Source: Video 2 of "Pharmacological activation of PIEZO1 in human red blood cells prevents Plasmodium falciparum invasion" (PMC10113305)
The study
The authors treat human red blood cells in vitro with chemical activators of PIEZO1, a mechanosensitive cation channel permeable to Na+, K+ and Ca2+, and test what this does to the cells and to their infection by the malaria parasite Plasmodium falciparum.

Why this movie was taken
It is part of the basic description of how red cells respond to the PIEZO1 activator Yoda1, here at 1 µM; companion movies show DMSO vehicle and 5 µM Yoda1. Human red blood cells from blood donors, with no parasites added, sit in a poly-L-lysine-coated slide chamber in complete medium (RPMI/albumax) at 37 °C and 5% CO2. Single panel, transmitted light (inverted brightfield microscope, 63x objective), no fluorescent marker. One image about every 10 s for about 20 min; the printed clock runs from -9 to 1200 s, with time 0 being the addition of Yoda1. The length of the white scale bar is not stated.

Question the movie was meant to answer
Does the shape of red blood cells change after 1 µM Yoda1 is added, and if so how, when, and in what share of the cells?

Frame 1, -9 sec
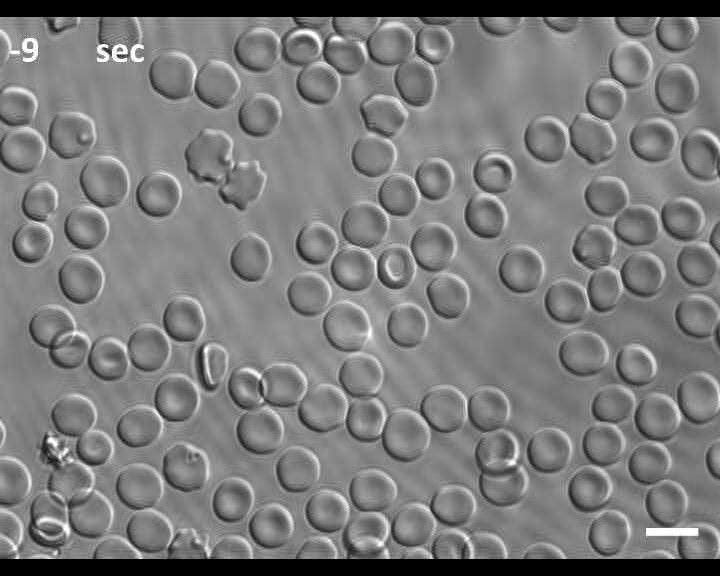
Mature human red cells have no nucleus or organelles, so their shape depends on the lipid bilayer, the spectrin-actin skeleton anchored beneath it, and the volume of haemoglobin-rich cytosol inside. Pumps keep that volume steady: the plasma membrane Ca2+-ATPase holds free Ca2+ very low, and the Na+/K+-ATPase keeps K+ high. PIEZO1 normally opens briefly when the membrane is stretched, as in capillaries. Yoda1 favours its open state without added force. From other work, the Ca2+ that enters can open the Gardos K+ channel, so KCl and water leave and the cell shrinks; Ca2+ can also disturb the skeleton and lipid asymmetry. Either route could turn a disc into a spiculated echinocyte, and the movie tests whether, when and in how many cells this happens.

Nine seconds before the drug, the population is at rest: most cells are smooth-edged discs, many with the shaded centre of a biconcave discocyte. The state is not uniform, though. Two touching cells in the upper field and one at the lower edge are already crenated, a few others are angular or bear small surface spots, and one appears tilted or folded. Cell age, handling or contact with the polylysine coat probably explains these, so they form the baseline for counting later echinocytes.

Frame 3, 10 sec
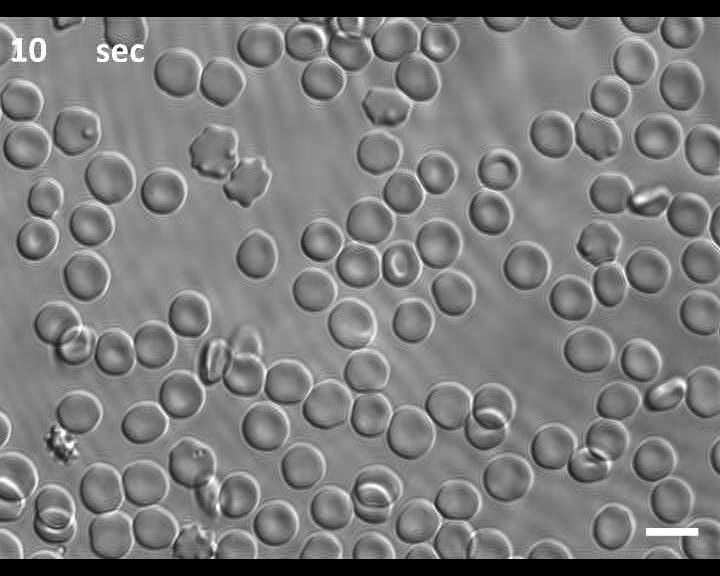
The red cells have just met Yoda1, and 10 s later the population has not made a clear change of shape: most of those still in place remain smooth discs. The addition mainly sorted cells by how firmly they were attached. Most stayed put on the polylysine, whereas loosely held cells were carried off, such as the small one beside the debris, and others arrived, several lying tilted or edge-on between neighbours. Those narrow profiles are therefore probably discs seen from the side, not shrunken cells.

PIEZO1 can open within seconds once Yoda1 reaches the membrane, so Ca2+ may already be entering, but this movie cannot show that. Shape should lag, because ions and water must move or the membrane be remodelled first. The flow could also stretch PIEZO1 briefly, which the DMSO movie controls for. A few outlines look more angular, including the upper-left cell with a surface spot, but it was irregular before and focus has shifted, so this is not yet a response. The crenated pair remains crenated.

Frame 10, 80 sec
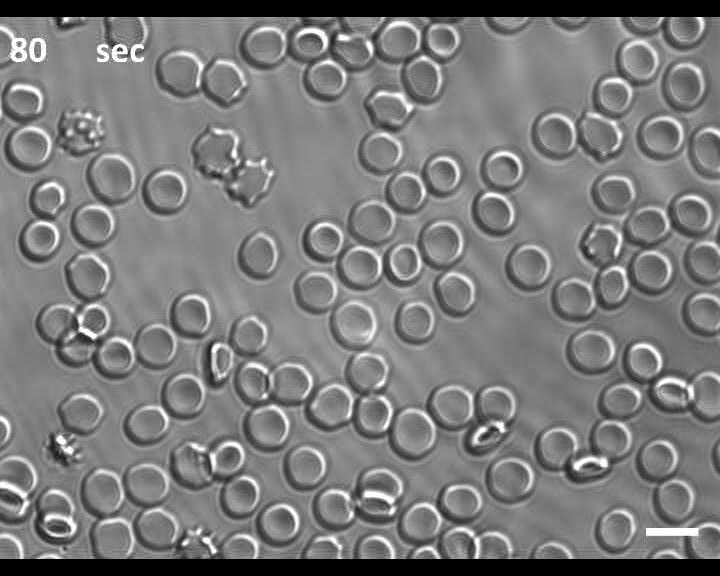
A minority of red cells has begun to turn from disc to echinocyte within 80 s of Yoda1. The clearest case is the upper-left cell that already carried a surface spot: knobs appear at its corners by about 50 s, then multiply until spicules cover it. A few others, including the cell below it in the left column and one of the upper touching pair, become more polygonal. The focus shift at 80 s sharpens every rim, so these milder changes are less secure. Most cells remain smooth discs.

This lag suits Ca2+ entry followed by KCl and water loss through the Gardos route, though Ca2+-driven changes in the bilayer or skeleton could contribute; outlines cannot separate them. Already irregular cells probably sit nearer the threshold, or differ in PIEZO1 activity or Ca2+ pumping. The originally crenated pair persists and still belongs to the baseline.

Some tilted cells have settled flat as ordinary discs, notably one between neighbours at the right, supporting the earlier side-view reading.

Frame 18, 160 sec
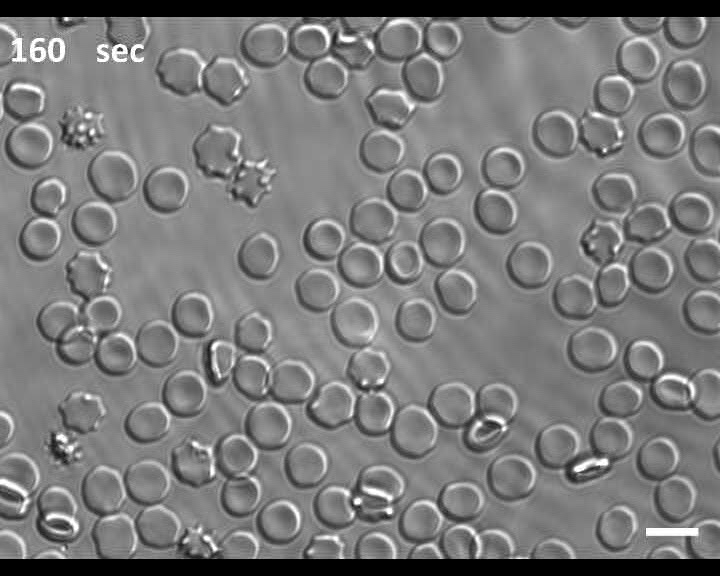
More red cells are now turning into echinocytes, and those already changing are moving further along the same path. The left-column cell that looked polygonal at 80 s is scalloped by about 120 s and knobbed around its rim by 160 s; an angular cell below it follows some 30 s later. This confirms that its earlier angularity was a real first stage, not just focus. Knobs also appear on a central cell and on others at the right, while the first responder's spicules become more discrete around a rounder, more compact body.

Perhaps a sixth of the cells are now irregular or spiculated, baseline included. Smooth discs persist beside them in the same medium, so threshold probably varies between cells, through PIEZO1 or Gardos activity, Ca2+ pumping or initial volume. Spicules probably form as excess membrane buckles outward while the spectrin skeleton limits each bulge. One of the baseline crenated pair has also sharpened, suggesting that Yoda1 can push pre-existing echinocytes further.

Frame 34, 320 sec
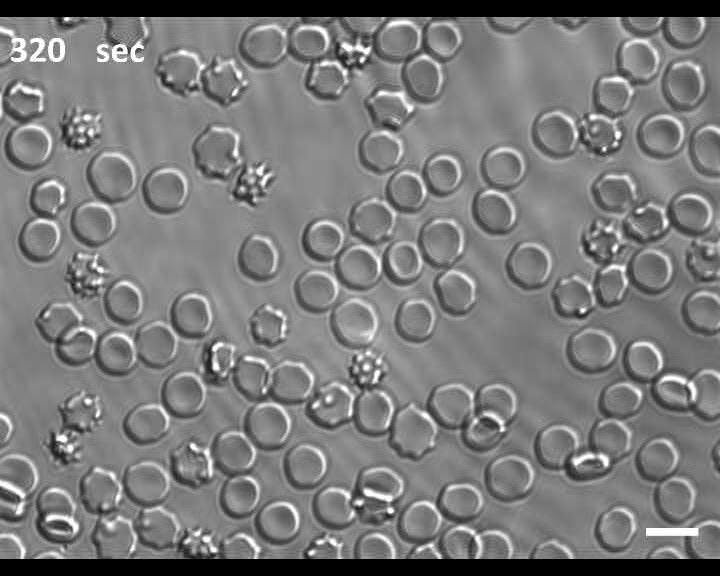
The response is spreading to new red cells while early responders progress from crenated discs towards compact, spiculated spheres. The left-column cell's scallops extend from its rim over its face by about 210 s, and by 320 s it is rounder and covered in spicules. The central knobbed cell makes this transition mostly within 30-50 s, and a disc at the right edge goes from smooth to spiculated between about 240 and 320 s. Several other discs have only reached scalloped outlines.

Roughly a quarter of cells are now irregular or spiculated, baseline included, but only about a tenth are fully spiculated. Late starts followed by fast transitions suggest that each cell must cross its own threshold, probably of Ca2+ load or water loss. The smaller, rounder profiles fit dehydration but do not measure volume. Progress is not inevitable: one of the baseline crenated pair became compact while its partner stayed scalloped. No responder has clearly recovered its disc shape, and no ghosts suggest lysis.

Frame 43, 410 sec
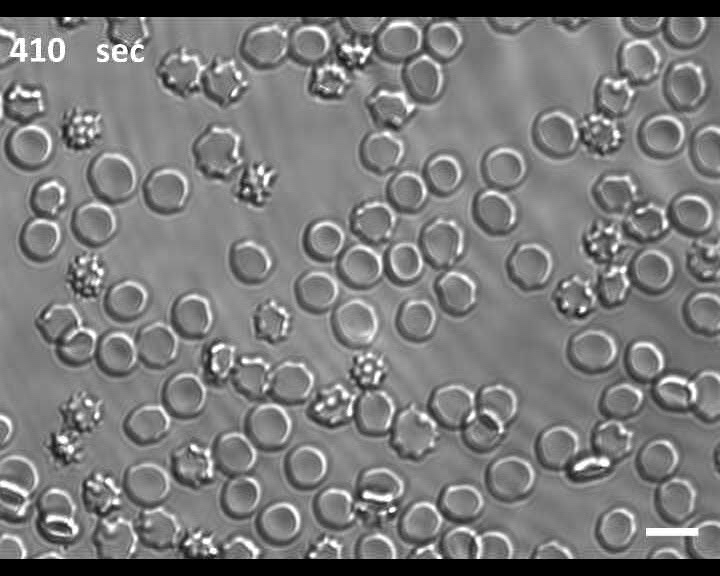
Red cells are still entering the response one at a time, so irregular or spiculated cells now make up about a third of the population, baseline included, and perhaps one in seven is fully spiculated. The scalloped cell at the lower left becomes spiculated within about 30 s and then grows more compact, and the angular cell at the top follows over a similar time. The cell below the central echinocyte progresses more gradually, adding knobs to its few surface spots. New starters include two discs on the right, smooth until recently and now notched.

Rim scallops generally precede bumps across the face, consistent with the disc's edge buckling before the whole cell rounds up. Speed varies: the scalloped partner in the baseline pair hardly changes, perhaps because Ca2+ pumping balances entry or because water loss has levelled off. Responders touch unchanged discs, which argues against contact spreading the response and favours cell-specific thresholds. No cell clearly reverts, and most remain discs.

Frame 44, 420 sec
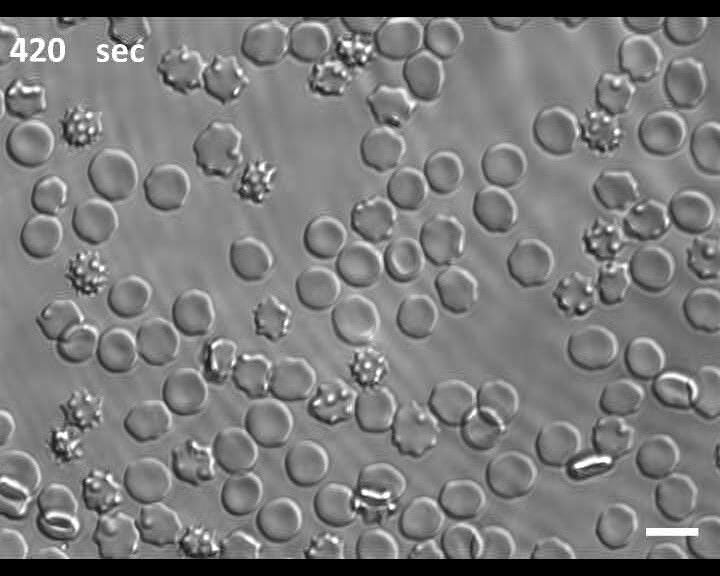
The red cells make no clear new step in these 10 s: the same cells are spiculated, the same ones scalloped, and the smooth discs between them remain smooth. Focus has shifted, softening rims and central dimples, so the slightly smoother look of some crenated cells, such as the knobbed one beside the lower-central discs, cannot be read as recovery. Likewise, the ring inside one central disc may reflect its tilt or cup depth rather than a drug response.

The new focal level does show the advanced echinocytes more clearly. The two oldest responders in the left column carry many separate, rounded knobs over the face as well as the rim, so these are real protrusions of the surface. This fits membrane bulging outward in small, regularly spaced units, probably limited by the spectrin skeleton. Ion and water movement may continue unseen, but any resulting shape change is too small to separate from the focus shift here.

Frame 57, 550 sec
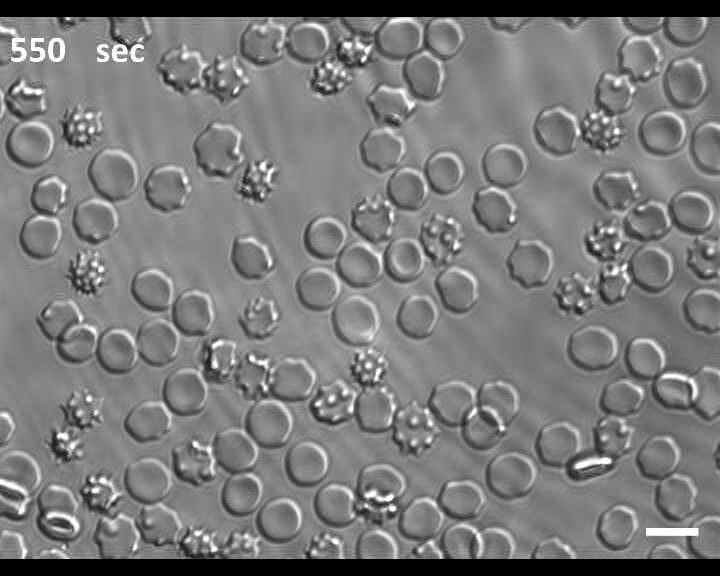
Red cells keep crossing into the response one by one, and cells already scalloped advance, so about 40% are now irregular or spiculated, baseline included, and nearly a fifth are fully spiculated. In the central cluster, a scalloped disc becomes covered in knobs, mostly between about 440 and 490 s. The cell joining the lower-left chain goes from angular to spiculated over a similar time, while its neighbour on the right gains only a few scallops. New starters include a left-hand disc, smooth at 420 s and notched by about 510 s.

The same rim-to-face sequence in late responders suggests that they differ mainly in when they cross threshold, not in how they change. The oldest echinocytes persist with little further change, perhaps near a new balance of ion and water fluxes. One right-hand cell looks less spotted, but tilt could explain this as well as partial relaxation. The loosely held crenated cell left of centre shifts and presents a rounder profile, probably by turning. I see no sign of lysis.

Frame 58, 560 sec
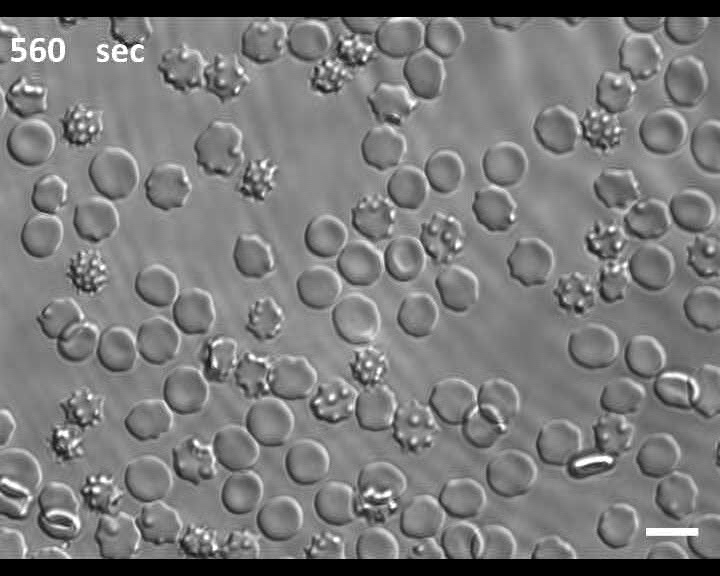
The red cells take no clear new step in these 10 s. The same cells are spiculated or scalloped, the smooth discs among them stay smooth, and the responding share remains about 40%, baseline included. Full transitions have taken roughly 30-50 s even in fast cells, so ions and water could still be moving without a visible change of shape.

The established echinocytes keep their knobs, with no smoothing towards a disc. Their spicules therefore outlast ordinary membrane flicker, as expected if the skeleton and reduced volume hold the bulges in place, though neither is measured here.

The loosely held crenated cell left of centre shifts again and looks narrower, most simply because it is drifting and turning rather than shrinking. The lobed cell in the lower-left cluster shows a more distinct bulge on its right side, but a slight focus change also alters the dimples of nearby discs, so I would not count this as progression.

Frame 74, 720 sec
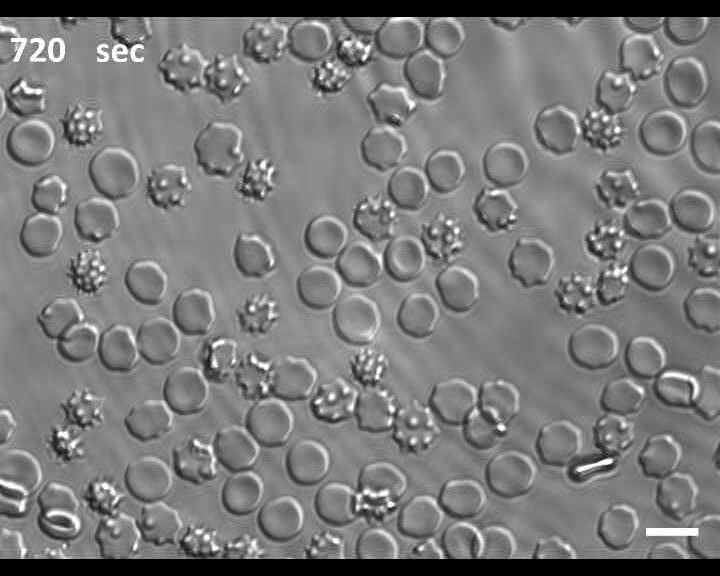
Red cells that had stalled at the scalloped stage are now completing the change to echinocyte, so almost half are irregular or spiculated, baseline included, and about a quarter are fully spiculated. The scalloped cell above left of centre keeps its form until about 640 s, then spreads knobs over its face by 720 s. An angular cell at the right changes over much the same period, and a cell below the central echinocyte gains rim knobs near the end. New starters still appear, including a lower-right disc that is now scalloped.

A long wait followed by faster conversion suggests that scalloped cells hold a partial Ca2+ load or water deficit until it passes a second limit. Other scalloped cells, such as the one right of the central cluster, do not advance.

One cell goes the other way. The right-hand cell that looked less spotted at 550 s loses its remaining surface spots between about 640 and 720 s, and its outline now approaches a disc. Its steady position and the slow fading make relaxation likelier than tilt, perhaps because Ca2+ pumping overtakes entry. I see no lysis. The tilted cell at lower right turns further edge-on, supporting the earlier side-view reading.

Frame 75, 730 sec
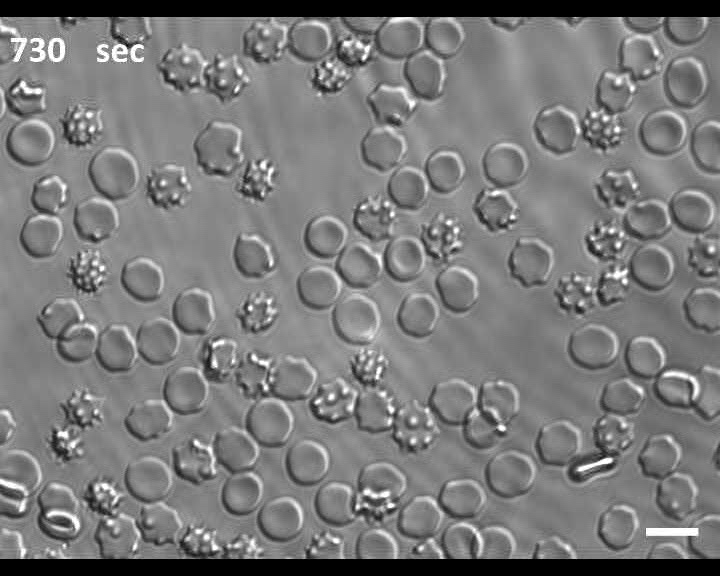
The red cells take no clear new step in these 10 s: the same cells are spiculated, scalloped or smooth, so almost half remain irregular or spiculated, baseline included. The pause fits earlier intervals of this length, because even fast conversions took several frames, and ion and water movement could continue unseen.

The loosely held echinocyte left of centre presents its knobs in a slightly different arrangement around the same compact body, most simply because it rocks or turns. The knobbed cell in the chain below it also shows a changed pattern of rim knobs, but one frame cannot separate remodelling from tilt, so I would not count it as progression or recovery. A disc in the left column shifts a little yet keeps its smooth outline, so its attachment is weak but its shape is unaffected.

Scalloped cells that neither advance nor relax are still consistent with fluxes near balance, though so short an interval is a weak test.

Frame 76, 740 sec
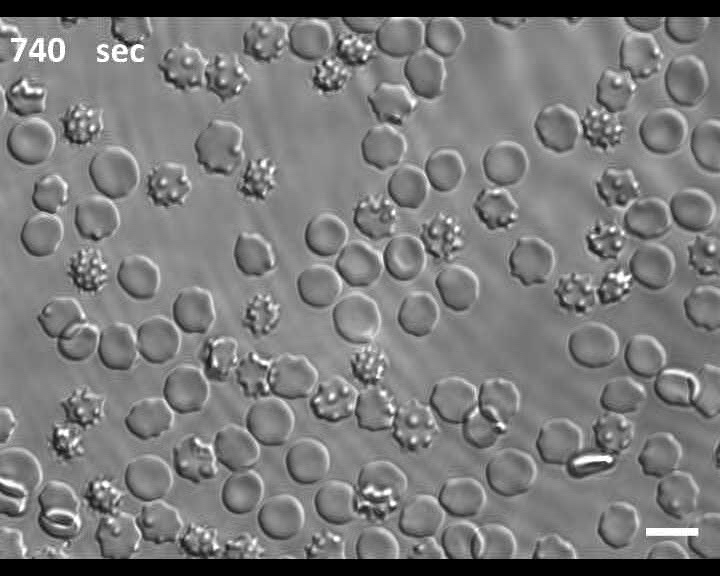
The red cells again take no clear step along the disc-to-echinocyte path: the spiculated, scalloped and smooth cells keep their stages, and almost half remain irregular or spiculated, baseline included. The scalloped cell right of the central cluster still has its rim notches and a mostly smooth face, so its long hold at this stage continues.

What changes is mainly how weakly held cells sit. The right-hand member of the echinocyte pair at the right looks narrower, with its knobs crowded together. This could be further rounding, but tilting is the simpler explanation for so abrupt a change, and later frames must decide. The loosely held echinocyte left of centre also narrows, in keeping with its earlier rocking. The edge-on cell at lower right loses some of its waisted look as it rolls, and the left-column disc drifts again while staying smooth. Such movements show weak attachment to the polylysine, not volume change.

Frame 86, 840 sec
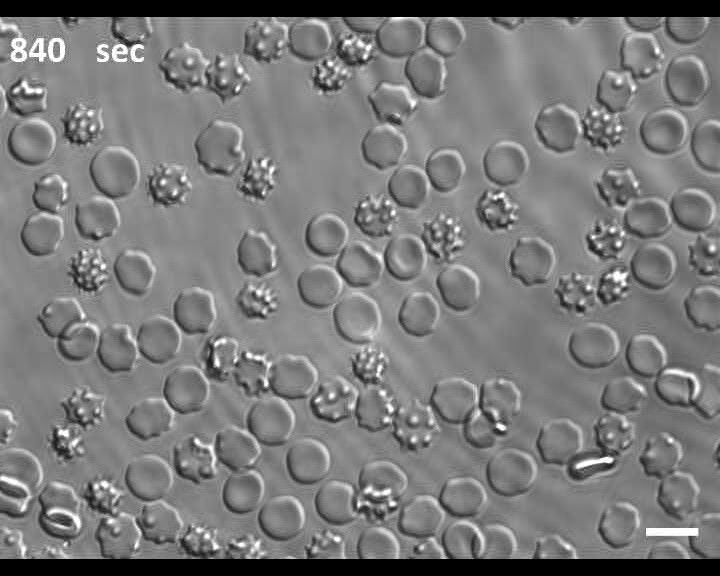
The red cells resume the response, and about half are now irregular or spiculated, baseline included, with a little over a quarter fully spiculated. Partly knobbed cells make the clearest advance. The angular cell right of the central cluster converts mostly between 760 and 820 s, and the one at the top of the cluster fills in its smooth face between about 780 and 840 s, while the left-centre cell with sparse knobs gains more of them gradually. This is consistent with water loss or membrane remodelling continuing after the first knobs form.

New discs are also starting: one in the left-hand chain and one in the central cluster each develop a notch, and the drifting left-column disc becomes angular. The scalloped cell right of the central cluster still holds.

Recovery runs beside this. The relaxing right-hand cell is now a nearly smooth disc, so its spots were lost rather than turned out of view. The knobbed cell just below the central echinocyte also shows fainter knobs, although its neighbour is gaining them. Each cell may therefore set its own balance between Ca2+ entry and removal. The right-hand member of the echinocyte pair stays narrow, and the loose echinocyte drifts toward its upper neighbour without losing its knobs. I see no lysis.

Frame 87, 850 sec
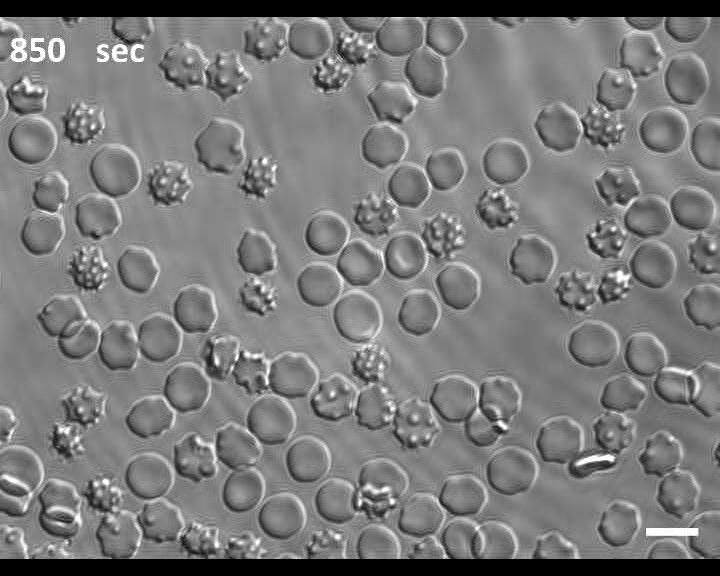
The red cells take no clear new step in these 10 s, and about half remain irregular or spiculated, baseline included. The established echinocytes keep their separate knobs, and the scalloped cell right of the central cluster still holds its notched rim and mostly smooth face.

The least settled cell is the recent starter in the left-hand chain, whose notch looks much shallower. This could mean that an early dent can still relax before the membrane commits to spicules. However, focus has shifted and other rims and surface marks soften too, including the indentation of the large angular upper-left cell, so a slight tilt or optics could explain it. I would not count it as recovery unless the outline stays smooth.

The loose echinocyte left of centre shows a new knob pattern and sits closer to its upper neighbour, consistent with its continued turning and drift. The crenated cell at the head of the chain below also looks different, probably because it rocked.

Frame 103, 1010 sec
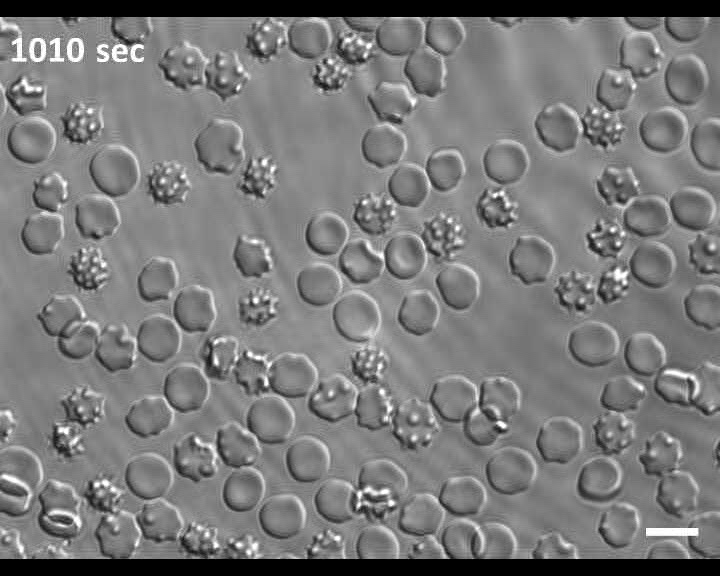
The red cells now move in both directions: new cells advance through the early stages while a few responders relax, so a little over half are irregular or spiculated, baseline included, and the fully spiculated share stays a little over a quarter. The recent starter in the left-hand chain settles the earlier doubt. Its indentation persists, a bump stands out beside it and its lower rim becomes scalloped by about 930 s. The angular cell above the loose echinocyte has several rim knobs by 1010 s, while the notch in a central-cluster cell deepens.

The clearest relaxation is in the cell just below the central echinocyte. Its lower face loses its knobs by about 920 s and only a few remain along its upper side, although the echinocytes touching it keep theirs. The upper-left spiculated pair also has fewer, blunter knobs, while the recovered right-hand cell stays smooth. Neighbours changing in opposite directions make a shared focus effect unlikely and suggest that Ca2+ pumping or fading channel activity can outpace entry in some cells, though neither is measured. The long-held scalloped cell still holds.

The edge-on cell at lower right rolls flat, mostly between about 980 and 1010 s, and shows a broad, smooth disc, directly confirming the side-view reading.

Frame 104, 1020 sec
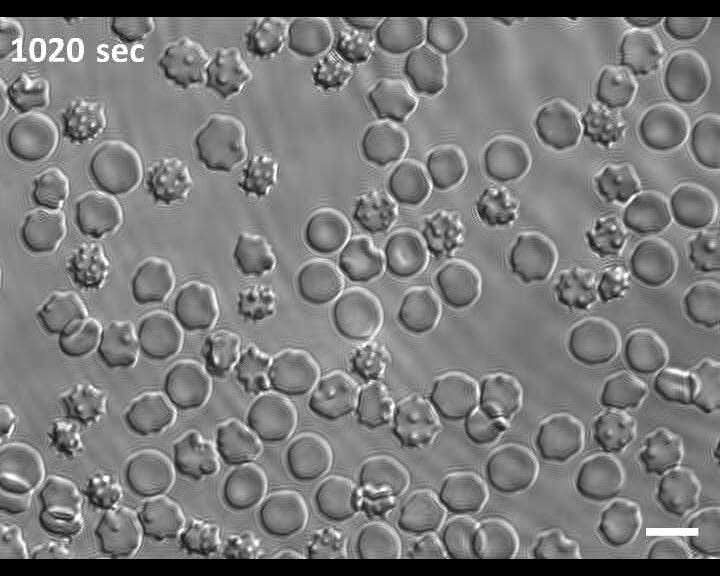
The red cells take no clear new step in these 10 s: a little over half remain irregular or spiculated, baseline included, and the smooth discs stay smooth. Focus has shifted, so the knobs that look fainter on the angular cell above the loose echinocyte, and on several spiculated cells, cannot be read as relaxation.

The new focal level instead shows the spicules from another depth. Face bumps fade on the upper crenated pair and the lower-left echinocyte while their rim points stand out, as expected if protrusions surround the body at different heights. The indentation of the central-cluster cell and the uneven outline of the recent starter in the left-hand chain both persist, so these early deformations are not just focus effects.

The long-held scalloped cell still keeps its notched rim and smooth face, consistent with a stable intermediate shape, though 10 s is a weak test. The recently flattened lower-right disc remains broad and smooth, and I see no clear lysis.

